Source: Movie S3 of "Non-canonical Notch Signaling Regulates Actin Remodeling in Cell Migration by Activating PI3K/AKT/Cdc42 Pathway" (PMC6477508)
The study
The authors use two human triple-negative breast cancer cell lines, MDA-MB-468 and MDA-MB-231, treat them with DAPT (a gamma-secretase inhibitor that blocks Notch activation), and test how this affects cell migration, membrane protrusions and the actin cytoskeleton.

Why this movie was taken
It is the untreated control for MDA-MB-231 cells; a companion movie shows the same line with DAPT. Cells were plated on 35 mm dishes in DMEM with 10% serum, moved to L15 medium 2 h before imaging, and kept at 37°C on a spinning disk confocal workstation. Single greyscale panel that looks like transmitted light; no fluorescent marker is mentioned for the live imaging. Images were taken every 15 min for 12 h, with 20 z-planes 4 µm apart; how the planes were combined or chosen is not stated. The file has 162 frames but only about 51 distinct ones, so many are repeats. No clock or scale bar is visible in the frames supplied.

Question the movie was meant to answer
Without the inhibitor, what do the shape and edge protrusions of an MDA-MB-231 cell do over 12 h, and does the cell move?

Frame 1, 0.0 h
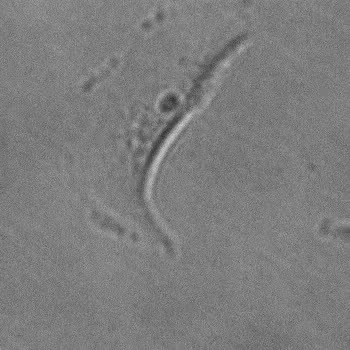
The system is a human triple-negative breast cancer cell of the mesenchymal-like MDA-MB-231 line, crawling or holding still on a flat dish. From other work, such cells move by polymerising actin to push out thin lamellipodia and ruffles, gripping the substrate through integrin adhesions, and using myosin II to pull in edges that are not protruding. Notch receptors, once cut by gamma-secretase, send their intracellular domain to the nucleus and can change the genes governing this machinery. DAPT blocks that cut; here it is absent, so this cell sets the baseline for protrusion and movement.

The cell already looks polarised. One long margin bows smoothly inward between two tapered ends, the shape expected of a contractile actin cable strung between adhesions, and its strong contrast suggests a thick or steep edge. Granules, probably perinuclear vesicles, lie on the convex side, next to a round, dark-centred body that could be a nucleolus or a large vacuole. The rest of the cell probably spreads out from there as a lamella too thin to give contrast; the short dark streaks further out may be ruffles at its margin, or separate material. If so, the concave side is the likely rear, but a single frame cannot show direction.

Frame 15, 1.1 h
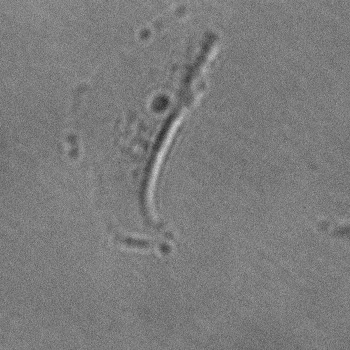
The cell is probably reeling in the upper end of its trailing side while its lower end holds and its opposite edge keeps ruffling. The upper tip first reaches further out, then swings inward toward the convex side by 1.1 h. The lower tip stays in place and gathers a compact ruffle, although the thin limb leading to it loses contrast. The middle of the concave margin barely moves. The arc therefore becomes shorter and straighter from one end, as expected if myosin II keeps pulling while adhesions at the upper end slip or release; adhesions are not visible here.

The streaks beyond the granules now look more like ruffles than separate material. They appear, vanish and re-form between images, and at 0.9 h they trace a broken curve facing the concave margin, outlining a broad, thin lamella. By 1.1 h the strongest one lies beside the lower end. Actin-driven ruffling is thus patchy and short-lived, with no clear net advance of that edge.

The round body and granules shift slightly toward the convex side, which modestly supports the concave side as rear. The round body's identity remains uncertain.

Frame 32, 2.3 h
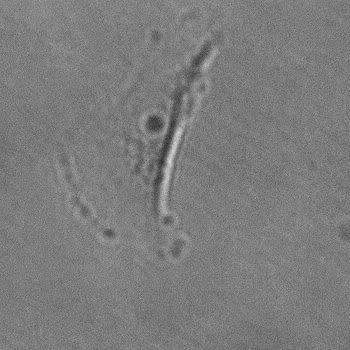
The cell is turning more than travelling: its protrusive activity concentrates toward the lower end while its contents shift that way. By 1.7 h ruffles link into a beaded curve reaching the lower tip, confirming that the streaks mark one lamella edge. After that the lower half of this edge holds or advances slightly. The upper flank ruffles again briefly just before 2.3 h, but by 2.3 h this has faded and the boundary there has drawn inward. The round body and granules drift together toward the lower end, as expected if cytoplasm, and perhaps the nucleus, follows the active front.

The concave margin straightens as its ends stay nearly fixed. Its whole middle moves outward, most in its lower stretch, so slipping of the upper end cannot explain this phase. A cable between anchors flattens when its line tension rises relative to the inward pull of the cortex, the balance that sets arc radius in other adherent cells (PMC8391736), so either stronger cable contraction or a slacker cortex could do it. Because the lower margin moves away from the ruffling front, this is not simple rear retraction, and net migration is still unproven.

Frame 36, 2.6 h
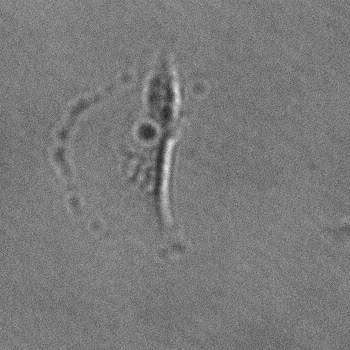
The cell has probably lost its grip at the upper end of the trailing margin. The long, oblique tip that had stayed almost fixed since 1.1 h has swung inward and shortened, and its material now sits in a thick, granular spindle above the round body, which shifts toward the convex side with it. This is how a tail under tension recoils when its adhesions release, gathering slack membrane and cytoplasm faster than it can spread them. The lower half of the margin stays taut, so its anchor apparently holds. A small stationary spot marks the vacated path. It already lay at the margin there from about 1.1 h, so it was not shed by this recoil; it could be an old attachment or debris that the cell had reached earlier.

Ruffling has meanwhile jumped to the upper flank, where the edge bulges outward as a continuous beaded arc; the lower flank holds its place but ruffles less. The concentration of ruffling at the lower end that I described was therefore temporary. In fibroblasts, tail release can trigger fresh protrusion by freeing membrane and actin, but the order here is unresolved. This is the clearest rear retraction so far, though the front facing the margin has hardly advanced.

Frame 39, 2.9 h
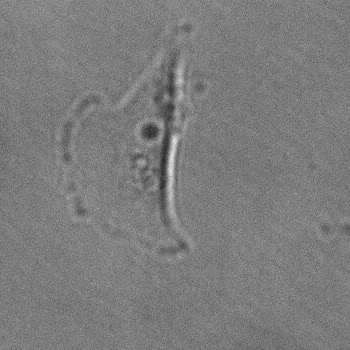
The cell is re-extending the end it had just pulled in. The thick upper spindle has thinned into a narrow strip along the margin, and the upper tip now reaches further out and ends in a small ruffle. The gathered cytoplasm and membrane probably fed this new protrusion, with actin polymerising at its tip. A ruffle also persists at the lower end, so the taut margin again spans two active ends. The retraction at 2.6 h was therefore a brief recoil, not a committed withdrawal of the rear.

Making room for the new arm, the upper flank has lost the bulging arc seen earlier. A straight, unruffled edge now runs from the upper tip to a notch beside the remaining lamella, as expected of an edge under tension between adhesions. The opposite front draws in slightly, while the round body and concave margin shift a little the other way. The stationary spot nearby argues against stage drift. This weakens the case for that side as rear: the cell is reshaping, with little net travel.

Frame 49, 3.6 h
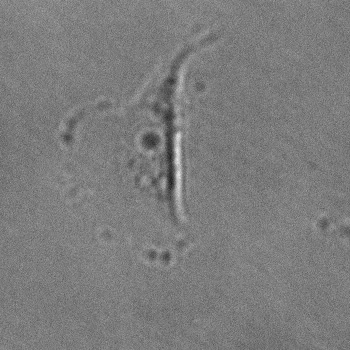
The cell is stretching out its upper arm while shifting its contents toward the other end. The arm's tip reaches past its 2.9 h position and curves toward the concave side, with most of the bend made by 3.4 h. Actin-driven growth at the tip probably explains the new reach, though tension from the departing cell body may also thin the arm into a tail. A line pulled evenly between two ends would curve evenly. The sharp bend above a nearly straight margin therefore suggests an adhesion or strong local pull there.

At the lower end, a broad ruffling edge replaces the pointed corner, but breaks into separate spots by 3.6 h and gains little ground. The round body and granules move that way while the nearby spot stays put, so the drift is real. The upper flank was not simply inert: a ruffle crossed its straight edge at 3.1 h, then vanished. With the opposite front hardly advancing, the cell is redistributing protrusion and cytoplasm rather than clearly migrating.

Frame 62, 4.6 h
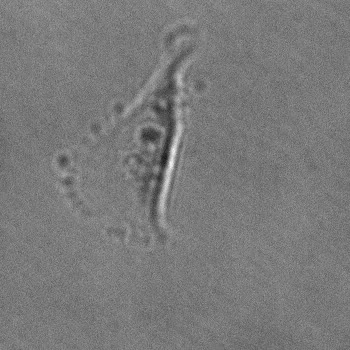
The cell is now pulling in the lower end of its trailing margin. A ruffle curls around that end at 3.9 h and spreads along the lower edge by 4.3 h, but fades by 4.5 h. The lower half of the margin then swings inward within a single 15 min interval, pivoting near the round body. Losing protrusion before recoiling suggests myosin-driven tension overcame an anchor no longer being renewed, though adhesions are not visible.

Actin-driven ruffling meanwhile sweeps onto the front facing the margin, linking into a long continuous arc by 4.5 h and breaking into spots by 4.6 h without clear advance. The upper arm shortens, regrows and shortens again, then forms a fan-like ruffle, so it is a cycling protrusion rather than just a stretched tail. Beside it, the shoulder of the lamella draws in and the flank straightens, leaving a roughly triangular cell.

The round body barely moves, edging back toward the upper end, so its earlier drift was not sustained. The rear has shifted, but the front has not.

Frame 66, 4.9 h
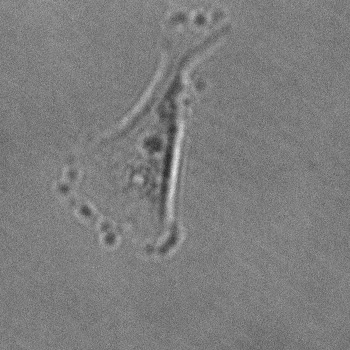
The cell is building a second broad front at its upper end, so it now pulls in opposing directions. The fan-like ruffle on the upper arm has opened into a wide, thin lamella with a beaded leading edge, probably through actin polymerisation along a broadened front. Its outer border swings out past the stationary spot while the bend beside that spot stays nearly fixed, supporting my guess of an adhesion there.

Between this fan and the older front, the upper flank has lost its ruffles and drawn into a smooth concave arc. That resembles the original margin: a non-protruding edge, probably under actomyosin tension between two anchored lamellae. The older front re-forms ruffles along its lower part but gains little ground.

The lower end regrows a thick curled ruffle and recovers its reach, but the margin above it moves back only about halfway, so the rear shift at 4.6 h was partly reversed. The round body and granules move toward the lower end, opposite to the expanding fan, so the cell is stretching rather than clearly migrating.

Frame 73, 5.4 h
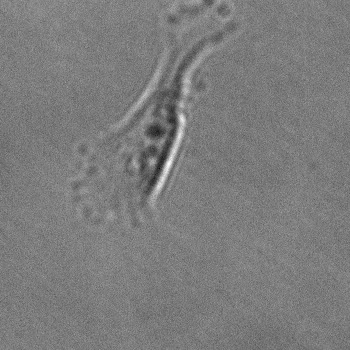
The cell appears to be settling its tug-of-war in favour of the upper fan, making the first shift that looks like directed movement. The fan's beaded edge advances by 5.1 h, while the lower end still ruffles at full reach. Between then and 5.4 h the lower end collapses inward, its thick ruffle disappears, and the older front draws back too, leaving small, faint ruffles. Because extension came first, the fan's pull may have helped break weakening adhesions, though myosin contraction behind it could have done so alone.

The lower margin stays straight as it swings inward from a sharp kink just below the stationary spot, suggesting that the tensioned edge is still held there. Only with this retraction do the round body and granules move toward the fan, reversing their earlier drift. My original concave-side rear no longer fits: the lower end now behaves as the tail. As past recoils reversed, this polarity may not last.

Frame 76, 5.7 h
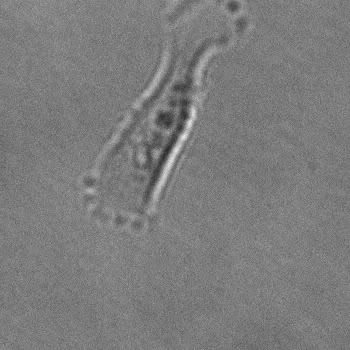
The cell is moving its body toward the upper fan, but the lower end is no longer withdrawing like a tail. The round body and granules continue toward the fan while a background speck stays put, so this is real movement. The fan's ruffles now wrap around its outer border; its furthest edge lies out of view, so its full advance cannot be judged.

The older front's shoulder has pulled in and lost its ruffles, and a smooth flank now runs nearly to the lower end. There, a compact beaded edge has formed and the long margin reaches slightly further down. Contraction along both sides has probably confined actin-driven protrusion to two opposing ends, leaving a narrow, bipolar cell.

The kink has shifted outward with the margin, and the cell edge has reached the stationary spot's site, where the spot is no longer distinguishable. That weakens my idea of a fixed adhesion there; the kink may instead mark where the bulky cell body meets the arm.

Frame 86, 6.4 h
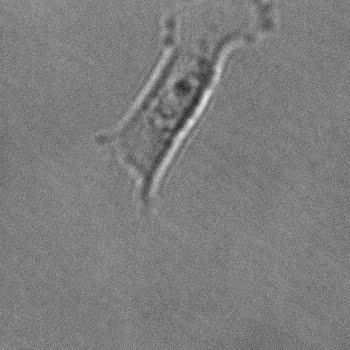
The cell is now moving its body into the upper fan, with the lower end becoming a true tail. That end's beaded edge thins to a few spots by 5.9 h, and its flank-side corner collapses between 6.2 and 6.4 h, leaving an oblique edge and a small knob, perhaps a last adhesion site or a retraction remnant. The tip of the long margin holds until 6.2 h, then draws back about as far as the body advances and narrows to a faint point. Its anchor probably slipped partway without the long recoil seen at the other corner. The compact lower front I described at 5.7 h was therefore short-lived.

The round body and granules advance at each step, most when that corner collapses, as expected if release of rear adhesions lets myosin-driven contraction and the fan's traction carry the body forward. The neck widens as the body enters it, while ruffles spread along both sides of the fan. The kink travels with the body and then smooths, supporting a body–arm junction over a fixed adhesion. This is the clearest directed movement so far.

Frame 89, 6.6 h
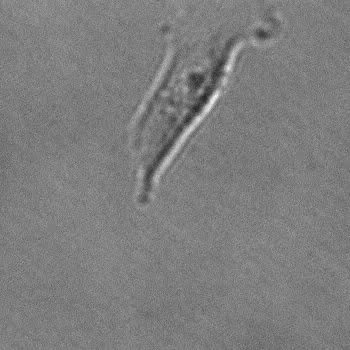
The cell is completing the release of its flank-side rear corner and narrowing into a single tail as its body continues into the upper fan. The small knob left at that corner is gone without visible residue, and the flank now curves steeply down to the tail. The knob was therefore probably a last attachment that let go and was pulled in, rather than a shed remnant.

The tip of the long margin stays almost in place, now ending in a compact spot, so this anchor probably still resists. The round body and granules move again toward the fan and also toward the long margin, which bulges slightly outward beside them. Release of the flank corner would leave the remaining contractile pull more aligned with the cell's long axis, though traction from the fan could also contribute.

Ruffling on the fan's flank side dwindles to a faint spot, while its opposite corner gathers into a thick curl. Protrusion is becoming lopsided, but most of the leading edge remains out of view.

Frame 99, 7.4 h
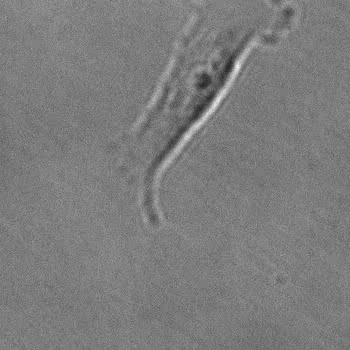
The cell has stopped moving its body into the upper fan and is protruding again from the end I called its tail. By 7.0 h small, beaded ruffles appear beside the flank-side rear corner that had just collapsed, probably the edge of a thin new lamella fed by actin polymerisation, and they persist as scattered spots to 7.4 h. The tail itself holds its length, thins and fades at 7.2 h, then reaches clearly beyond its old tip as a curved, finger-like arm. Passive stretching would need the body to move away, but the round body dips slightly toward the tail and then returns, so active outgrowth fits better.

The fan stays active: its curled corner pushes outward, thins, then re-forms as a thick double ruffle. Its flank side draws inward while the long margin bulges outward beside the body, so the cell moves sideways more than lengthwise. Tail commitment at 6.4–6.6 h was therefore temporary.

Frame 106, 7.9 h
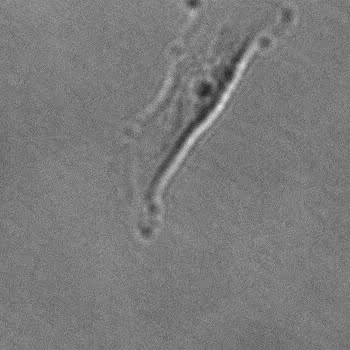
The cell briefly turns its former tail into a second lamella, then starts to withdraw that sheet while drawing its contents back the same way. By 7.7 h, ruffles line a border well outside the finger, between the flank-side corner and a beaded knob at the finger's tip. By 7.9 h most of these have faded and the border has moved in toward the finger as a faint, nearly straight edge from corner to tip, while the tip itself has pushed slightly further and still ruffles. Actin polymerisation probably filled the gap beside the finger with a thin sheet; once ruffling stopped, cortical tension probably pulled its edge in between the two ends.

The round body moves toward this end, mostly by 7.7 h, as the lower long margin swings outward and the bend at the finger's base shifts toward the tip. That fits the lower end bearing more of the cell's tension. The fan's curled corner meanwhile stretches into a line, then breaks into two spots without advancing, and the flank bows inward between ruffle spots. Drift into the fan has thus partly reversed: protrusion again competes at both ends.

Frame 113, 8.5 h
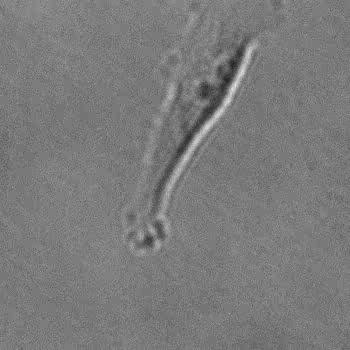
The cell is concentrating protrusion at the tip of its lower end while pulling in the flank beside it. The flank-side corner disappears by 8.2 h, and the flank straightens into a smooth edge close to the long margin, narrowing the cell there. Its anchor probably gave way, letting cortical actomyosin draw the edge in. This completes the withdrawal of the thin sheet that had begun by 7.9 h, so no broad second lamella was kept.

Two small ruffles sit at the tip by 8.2 h. By 8.5 h they have become a compact rosette that is wider and reaches slightly further, suggesting renewed actin polymerisation. Membrane and actin freed from the lost corner could feed it, but timing alone cannot show that.

The lower long margin moves slightly outward, yet the round body hardly shifts, so the drift toward this end has stalled. Ruffles at the upper fan's near corner fade, though a focus change may contribute. The cell is again elongated and bipolar, without clear net travel.

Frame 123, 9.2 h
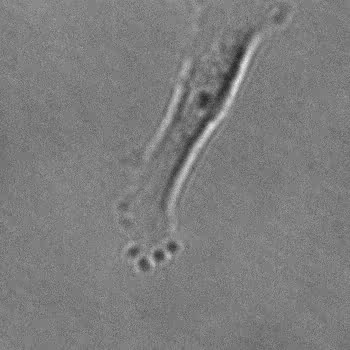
The cell is now building a real lamella at its lower end and shifting its contents toward it. The compact rosette opens into a fan: its beaded edge advances steadily, and from 9.0 h new ruffle spots line the flank-side border, spreading outward by 9.2 h. Actin polymerisation is probably widening a thin sheet, in the same way the upper fan grew from a small tip.

Behind it, the flank loses its last ruffle and becomes a smooth, high-contrast edge that draws inward higher up. The two long sides now probably both act as contractile, non-protruding edges, confining protrusion to the ends.

The round body moves toward the lower fan, mostly after 8.7 h, and the bend in the long margin sharpens and shifts the same way, as expected if the thicker cell body is following. The upper fan has not given up: a ruffle reappears at its near corner by 8.7 h, so its fading at 8.5 h was temporary. Polarity now leans toward the lower end, but both ends still pull.

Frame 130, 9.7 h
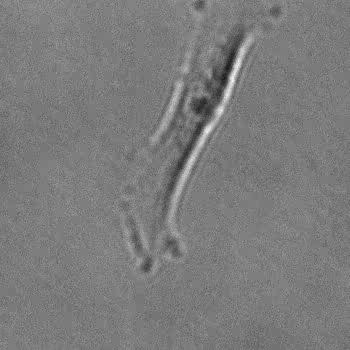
The cell has stopped extending its lower fan and is reorganising the ruffles along the edge it already holds. By 9.5 h the beaded front breaks into separate spots with almost no gain in reach. By 9.7 h a long ruffle runs up the fan's flank-side border, leaving a gap before a small clump near the long margin. Actin assembly has probably shifted toward that border, though ruffles can also fold back without producing net advance. The steady growth I described at 9.2 h has therefore paused.

The round body moves further toward this fan by 9.5 h, then holds its lengthwise position. The upper long margin draws inward while its lower stretch and the opposite flank stay nearly fixed, narrowing the cell body; cortical contraction could do this while the lower end remains anchored. At the upper fan, the curled corner splits into weaker spots, but a new spot appears on its flank side by 9.7 h. Both ends thus remain active, without a settled direction.

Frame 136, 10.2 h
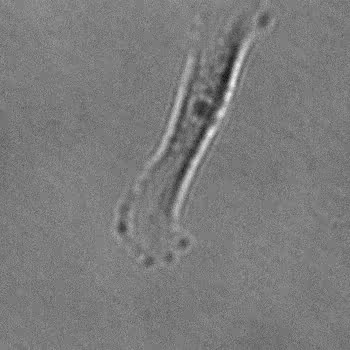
The cell is reshaping its lower end into a rounded, paddle-like lamella behind a narrowing waist. Ruffles fill the gap near the long margin by 10.0 h, and by 10.2 h a beaded arc runs around the whole tip. The sheet bulges outward on both sides but gains no forward reach, so actin assembly is probably spread around the rim and balanced by retrograde flow or membrane tension. The flank-side bias I noted at 9.7 h was therefore brief.

Behind it, the flank draws inward. A faint spike and a few ruffle spots project there at 10.0 h, then give way to a continuous, smooth concave edge. The spike could be a short-lived protrusion or a retraction fibre; the smooth edge suggests cortical contraction between the cell body and the fan.

The upper fan's activity flips from its flank side at 10.0 h back to the opposite corner. The round body barely moves, so both ends still appear to be holding the cell in place.

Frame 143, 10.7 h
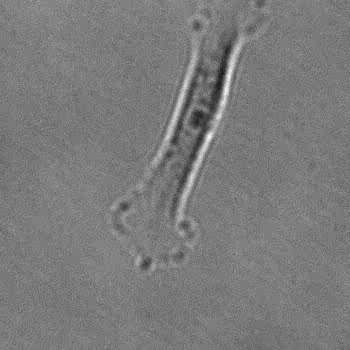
The cell is drawing into a dumbbell, with ruffling lamellae at both ends of a narrow body, while its contents edge toward the lower one. At 10.6 h a long, straight ruffle joins the lower fan's flank-side corner to its tip. By 10.7 h it is gone, leaving curls at both corners and a beaded rim between the tip and the long margin. The corners flare slightly outward but the tip barely advances, so actin assembly is probably still widening the sheet rather than driving it forward.

The round body starts moving toward this fan by 10.6 h and moves further by 10.7 h, with the bend in the long margin following. The pause I noted at 10.2 h has thus ended. The upper long margin draws inward and both flanks stay smooth, as expected of contractile edges.

The upper fan now ruffles at both corners, closer to the body. This could mean new protrusion along the neck or its base being pulled inward. With its far edge out of view, whole-cell migration remains unproven.

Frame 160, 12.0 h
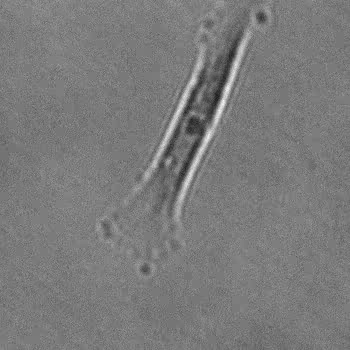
The cell is cycling its lower fan rather than extending it. By 10.9 h the flank-side corner has pushed out to a point as the ruffle near the long margin disappears; by 11.3 h that opposite corner ruffles strongly again. The tip gains a little ground, but the whole fan draws in to a smaller, rounded sheet at 11.8 h and flares again by 12.0 h. Actin assembly and contraction probably alternate here, with anchors lasting too briefly to secure each gain.

The flank is not purely contractile: a spike projects near the fan's base at 11.5 h, and a small knob sits beside the round body at 11.8 h, before the edge smooths again. These could be one protrusion moving along the side or two separate, bleb-like or ruffling events.

The round body inches toward this fan, while the upper body shifts sideways and the upper end keeps ruffling. Without the inhibitor, this cell thus protrudes actively throughout but repeatedly reverses, showing local movement without sustained directional migration.

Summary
This untreated MDA-MB-231 cell behaves as a mechanical tug-of-war: thin, ruffling lamellae, probably actin-driven, pull on the cell from separate sites, while smooth margins, probably under actomyosin tension, stay mostly quiet between them. From 0 to 4.6 h, a broad lamella ruffled opposite a long margin without clear advance. That margin began concave, was nearly straight by 3 h, and its ends retracted and regrew. By 4.9 h the upper arm opened into a fan. The lower end collapsed by 5.4 h, and the contents moved into the fan until 6.6 h, the clearest directed phase. New ruffles appeared at the former tail by 7.0 h, and a first thin sheet there was withdrawn by 8.2 h. By 9.2 h the tail had become a second fan, and the contents drifted back toward it. From 10.2 to 12.0 h the cell was a narrow body between two active ends, its lower fan shrinking and flaring. Integrin adhesions probably determine which end holds, but neither adhesions, myosin nor Notch activity is visible.

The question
Without the inhibitor, the cell changes from a broad, asymmetric shape (0.0, 3.6 h) to an elongated, bipolar one (6.4, 8.5, 12.0 h). Its edges keep ruffling, forming and losing protrusions at shifting sites. It does move locally: the round body drifts toward the lower end until about 5.1 h, moves quickly toward the upper end until 6.6 h, and comes partway back by 12.0 h. It finishes within a fraction of a cell length of its start, a net shift of only about one-sixth of the path it covered. I see no sustained directional migration. The movie answers shape and protrusion clearly, but movement only partly, because the upper edge lies out of view and only one cell is followed. It cannot show Notch's role alone. The single DAPT-treated cell in the companion movie also ruffles at both ends of an elongated body, so many cells per condition are needed.

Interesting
First, protrusion moves between opposite ends, and no tail lasts. Two fronts may compete for Rac activity, membrane or actin. In neutrophils, membrane tension lets protrusion sites inhibit one another (PMC4900667), and in this cell line Rac1 and RhoA activity is proposed to travel in waves from front to rear (PMC7380942). I am confident of the switching, but not its cause. Rac and RhoA biosensors in many cells, with a wider field, would test this.

Second, the lower end regrows over ground it occupied earlier: its 12.0 h fan overlaps the zone ruffled from 2.6 to 5.1 h, with its tip slightly beyond. Deposited matrix or adhesion remnants may favour return, as cell-laid footprints containing fibronectin and laminin appear to do in MDCK cells (PMC8257581), but chance is possible; confidence is low. Labelling fibronectin and paxillin, then comparing regrowth on visited and fresh substrate, would help.

Third, the long sides rarely ruffle, and the fastest body movement, 5.1 to 6.6 h, overlaps with repeated retraction: the lower end by 5.4 h, the older front's shoulder by 5.7 h, and the flank-side corner by 6.4 and 6.6 h. Side tension may confine protrusion and store pull that is released when adhesions fail, but images 15 min apart cannot show which came first; confidence is moderate. Laser-cutting the margin, or local myosin inhibition with labelled adhesions, should cause recoil or side protrusion.

